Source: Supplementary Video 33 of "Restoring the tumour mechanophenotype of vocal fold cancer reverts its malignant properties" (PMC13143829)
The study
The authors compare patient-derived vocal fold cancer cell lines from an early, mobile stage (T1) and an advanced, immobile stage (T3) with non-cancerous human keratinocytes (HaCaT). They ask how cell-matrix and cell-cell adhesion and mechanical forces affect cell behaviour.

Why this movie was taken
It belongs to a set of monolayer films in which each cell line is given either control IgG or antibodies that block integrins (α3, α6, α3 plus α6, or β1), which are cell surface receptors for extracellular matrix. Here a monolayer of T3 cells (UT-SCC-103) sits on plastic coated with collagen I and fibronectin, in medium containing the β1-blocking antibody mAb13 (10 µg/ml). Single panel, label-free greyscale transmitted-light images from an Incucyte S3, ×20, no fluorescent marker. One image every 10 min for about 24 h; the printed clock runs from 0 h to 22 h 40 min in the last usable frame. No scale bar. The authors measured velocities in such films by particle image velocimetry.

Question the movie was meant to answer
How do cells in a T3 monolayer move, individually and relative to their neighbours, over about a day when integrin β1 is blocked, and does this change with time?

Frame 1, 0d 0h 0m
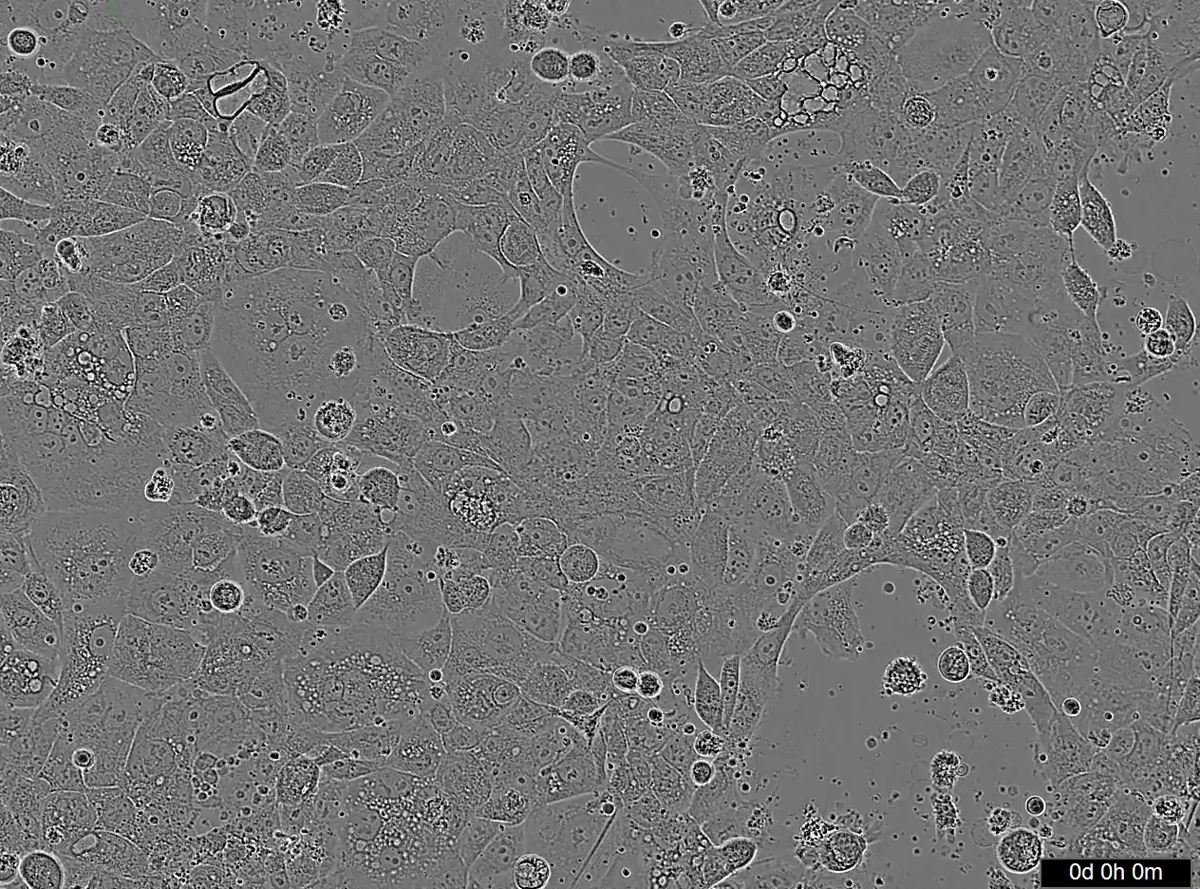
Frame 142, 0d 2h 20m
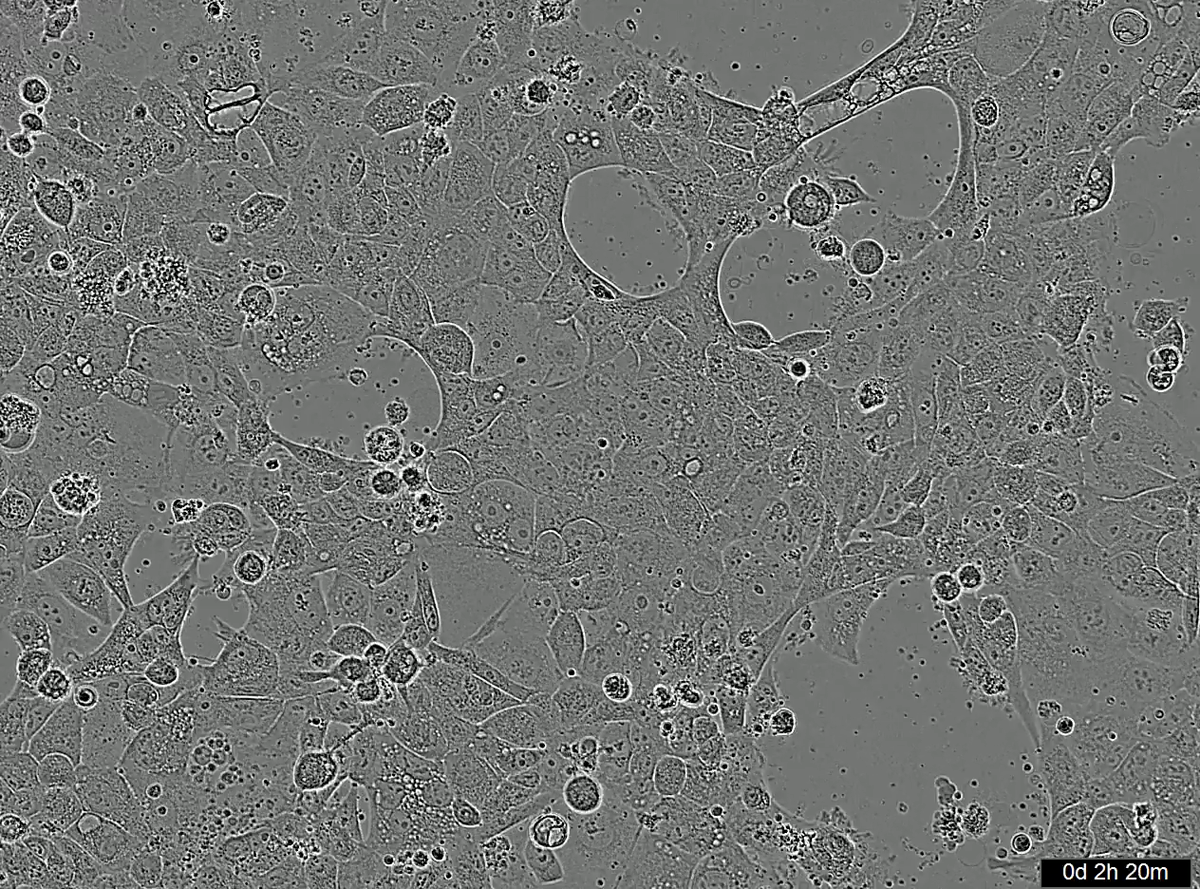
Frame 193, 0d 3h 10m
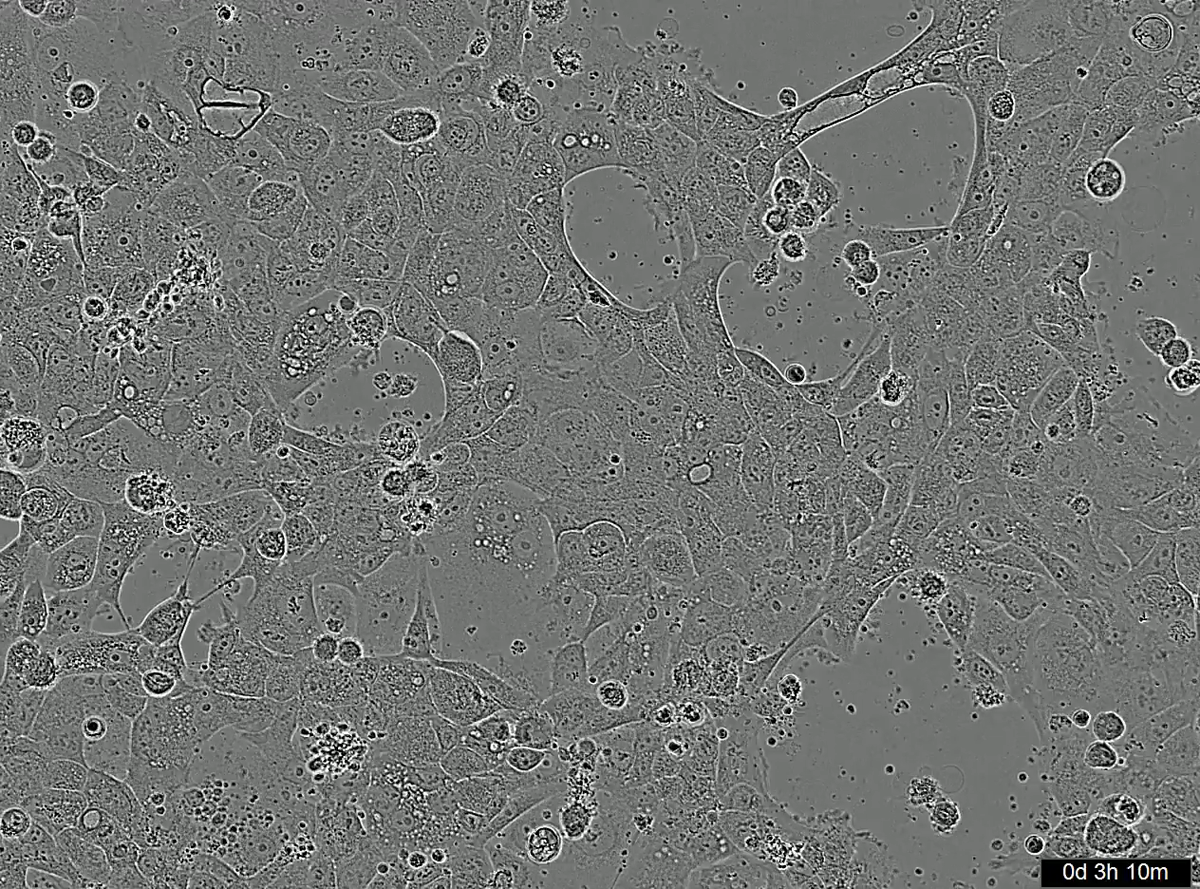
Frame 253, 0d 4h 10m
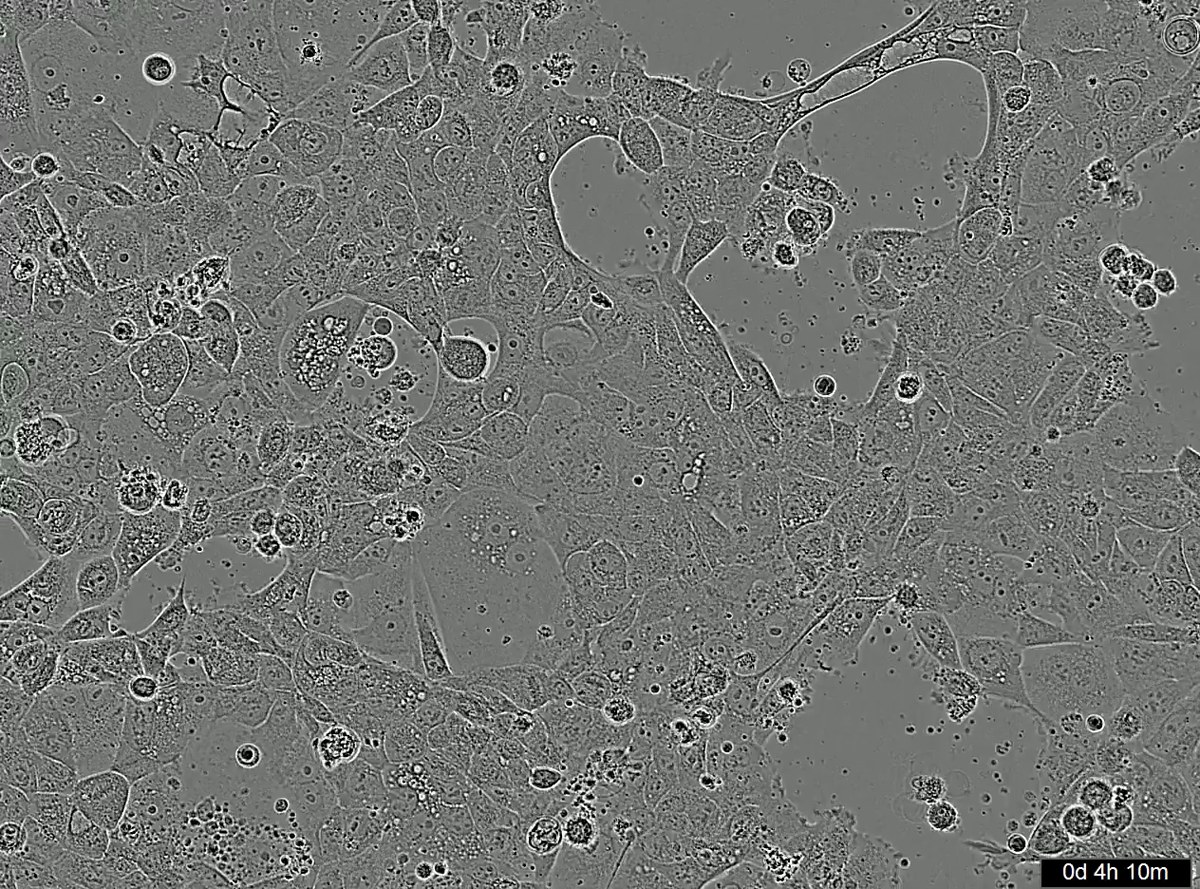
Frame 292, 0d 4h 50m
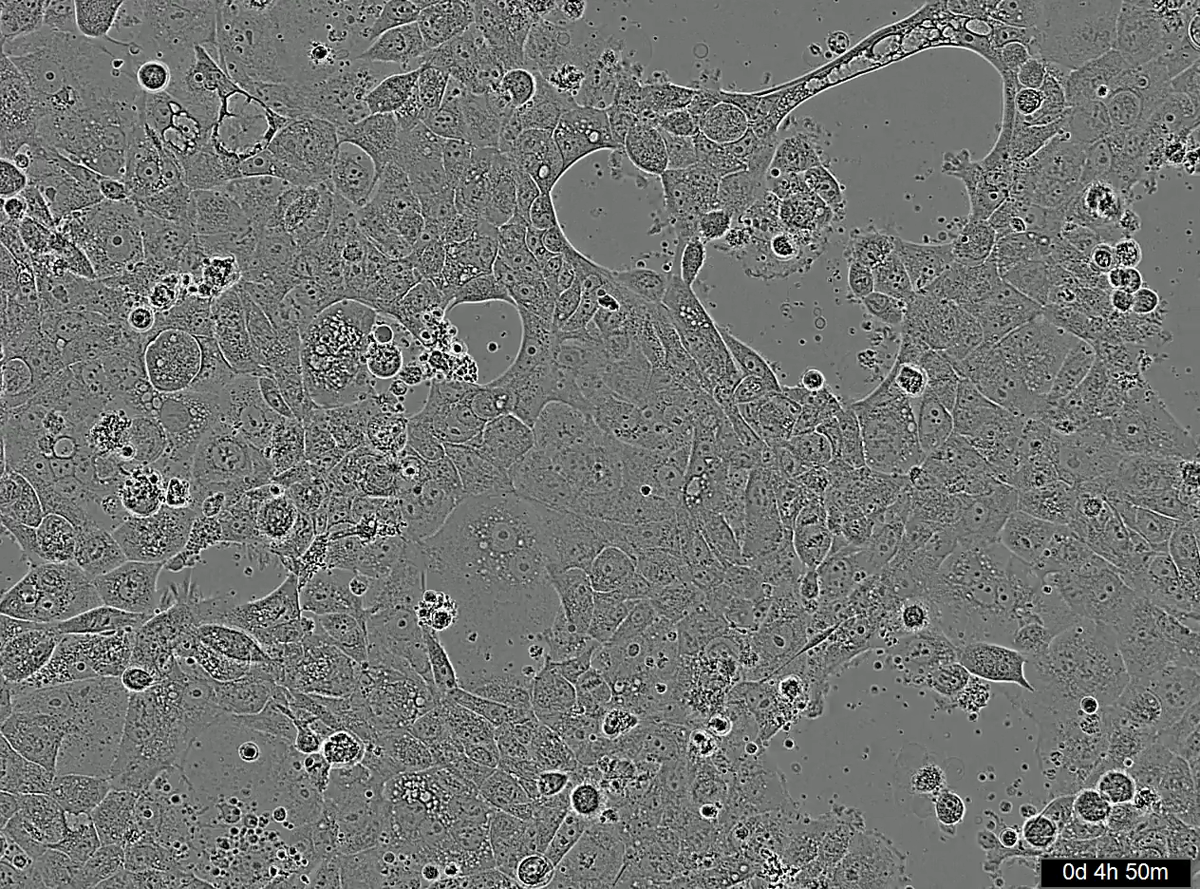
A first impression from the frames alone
Vacuoles change with cell spreading: lost as one cell is stretched, gained as another retracts. Frames: at 0 h the upper cell holds a compact cluster of large vacuoles. As the gap opens the cell is drawn into a strand, the vacuoles line up in a row by about 1h 50 min, look smaller by 5h 50 min and can no longer be made out in the thin strand by 6h 30 min. The giant does the opposite: it starts very flat with few large vesicles, and its interior fills with them between about 2 h and 5 h as its footprint shrinks. Known: cells that lose spread area can store surplus membrane in invaginations or vacuole-like dilations, and stretched cells draw on such reserves. Inference: vacuoles in these cells may partly act as a membrane and volume reservoir that reads out spread area, not only as a sign of toxicity. This rests on two cells, and death-linked vacuolation of the giant is a strong alternative.

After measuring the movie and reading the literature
Vacuoles fade on spreading, appear on retraction
In sheets of throat cancer cells, one large flat cell filled with vacuoles after it began to shrink and one compact cell lost vacuoles after it spread, but a cell stretched into a bridge kept its vacuoles for hours, and other cells did not follow a simple rule.

The claim joins two cells: one stretched over a gap that loses vacuoles, one retracting giant that gains them. One of the two holds. The decisive test, separating true vacuole loss from lost optical contrast, cannot be run on these label-free films, and footprint was outlined in only two of seven cells followed.

The bridge cell starts with at least eleven large vacuoles. Over three to four hours these become about two very large, elongated ones along the strand. Traced vacuole area goes 2612 px at 0 h, 1660 at 2 h, 2285 at 4 h, 1781 at 5 h: lower, but not a steady loss. At 6 h 30, when they were said to be invisible, a long row fills the strand, and a large vacuole remains at 7 h 00. It goes within 10 min; later, vacuoles sit at the strand's base and near its right shoulder. From 5.5 h the image edge cuts the cell. Merging, squeezing to the ends and clipping is the simplest reading.

The giant's footprint fell from 22972 to 16390 px by 1.5 h with vesicle area almost unchanged (123 to 148 px); vesicle area then reached 631 px by 2 h 40 min at a footprint of 7893. Shape changed first. The cell was debris by about 7 h, so dying may have caused both.

A third cell, found here, spread from 4996 to 20851 px between 2 and 4 h. Its vesicle area was still 346 px at 3 h, then 180 at 4 h and 130 at 6 h, and it lived on. Its outline jumped as a flat area joined it, so misassignment is possible.

In other films, vesicle signal fell in one IgG cell (625 to 153 px) and in one α3α6 giant (1888 to 395 px), with spreading judged by eye. Against: an IgG giant stayed vacuolated while very flat for about seven hours; a main-film neighbour vacuolated with no clear change of spread; and the α3α6 giant's signal rose from 2168 to 2667 px between 1 and 4 h as its vacuolated zone enlarged. Four of seven cells fit, three do not. The presence of vacuolated cells under IgG shows that β1 block is not needed for vacuoles; the full retraction sequence was measured only under anti-β1.

Fig. 3, Extended Data Fig. 4, the Supplementary Information and the text searched do not deal with vacuoles. The nearest paper opened describes a vacuole formed in detached, actin-disrupted cells and dispersed on reattachment. Micron-sized membrane reservoirs vanish in minutes, which weakens the reservoir label. I judge this a small new case of a known behaviour; cause and membrane storage remain inference.

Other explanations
1. Optical/geometry effect, about 0.35 as a main contributor: thickening crowds and brightens existing small vesicles, flattening dims them. For: α3α6 giant keeps vesicle outlines at 17 h 50, and its signal falls less at a lower threshold (3128 to 1034 at >135; 1888 to 395 at >150). Against: new discrete vesicles appear in the giant from 2 h. Not separable here.
2. Death-linked vacuolation of the giant, about 0.3. For: debris by about 7 h, heavy death in all films. Against: vesicles rise after shrinkage begins; but dying could start both. It does not explain the third cell, which lives and loses vesicles.
3. Bridge vacuoles squeezed to the strand ends or off the image about 0.75; discharge or collapse of one at 7 h 00-7 h 10 about 0.2. For squeezing: vacuoles at both ends afterwards, nucleus already at the right. The 10 min interval cannot separate them; passing to a neighbour is not testable.
4. Vacuole ageing unrelated to shape, about 0.2 for the third, IgG and α3α6 cells: their vesicle signal falls with time as well as with spread.

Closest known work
Nearest: PMC11542918 (opened passages). Suspended epithelial cells with disrupted actin merge macropinocytosis-like vacuoles into one giant vacuole; on reattachment it breaks into smaller vacuoles that are eliminated as adherent shape returns. Same: merging, appearance with lost attachment, loss on re-spreading. Differs: suspension plus latrunculin; adherent cells did not form them. Left as new: similar timing in single adherent T3 cells in a sheet without an actin drug, gain seen in 1 cell.
PMC4490354 (opened passages): stretch release makes 0.5-1 µm reservoirs and osmotic change makes vacuole-like dilations, resorbed in about 2-3 min, the latter driven by water confinement. Same: area loss stored in membrane structures. Differs: minutes not hours, so it argues against the same structure.
PMC4329815 (abstract only, a check, not opened): macropinocytic vacuolation with non-apoptotic death, the death rival.
PMC9944300 (abstract only, a check, not opened): giant vacuoles in Schlemm's canal cells as inverse blebs.

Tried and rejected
Automatic vacuole segmentation by dark rings and by watershed: overlays missed the largest vacuoles, numbers discarded. Strand width from halo peaks: too few peaks, discarded. Global phase correlation for drift: dominated by tissue flow, not used. Reversal test in the third cell: a hole opened beside it at about 9 h, but it stayed large with small vesicles, so no reversal was available. Not done: footprints in the IgG and α3α6 films, a blind survey of all vacuolated cells, and repeat tracing for error. Cells were chosen because they were visibly vacuolated or changing, which favours striking cases.

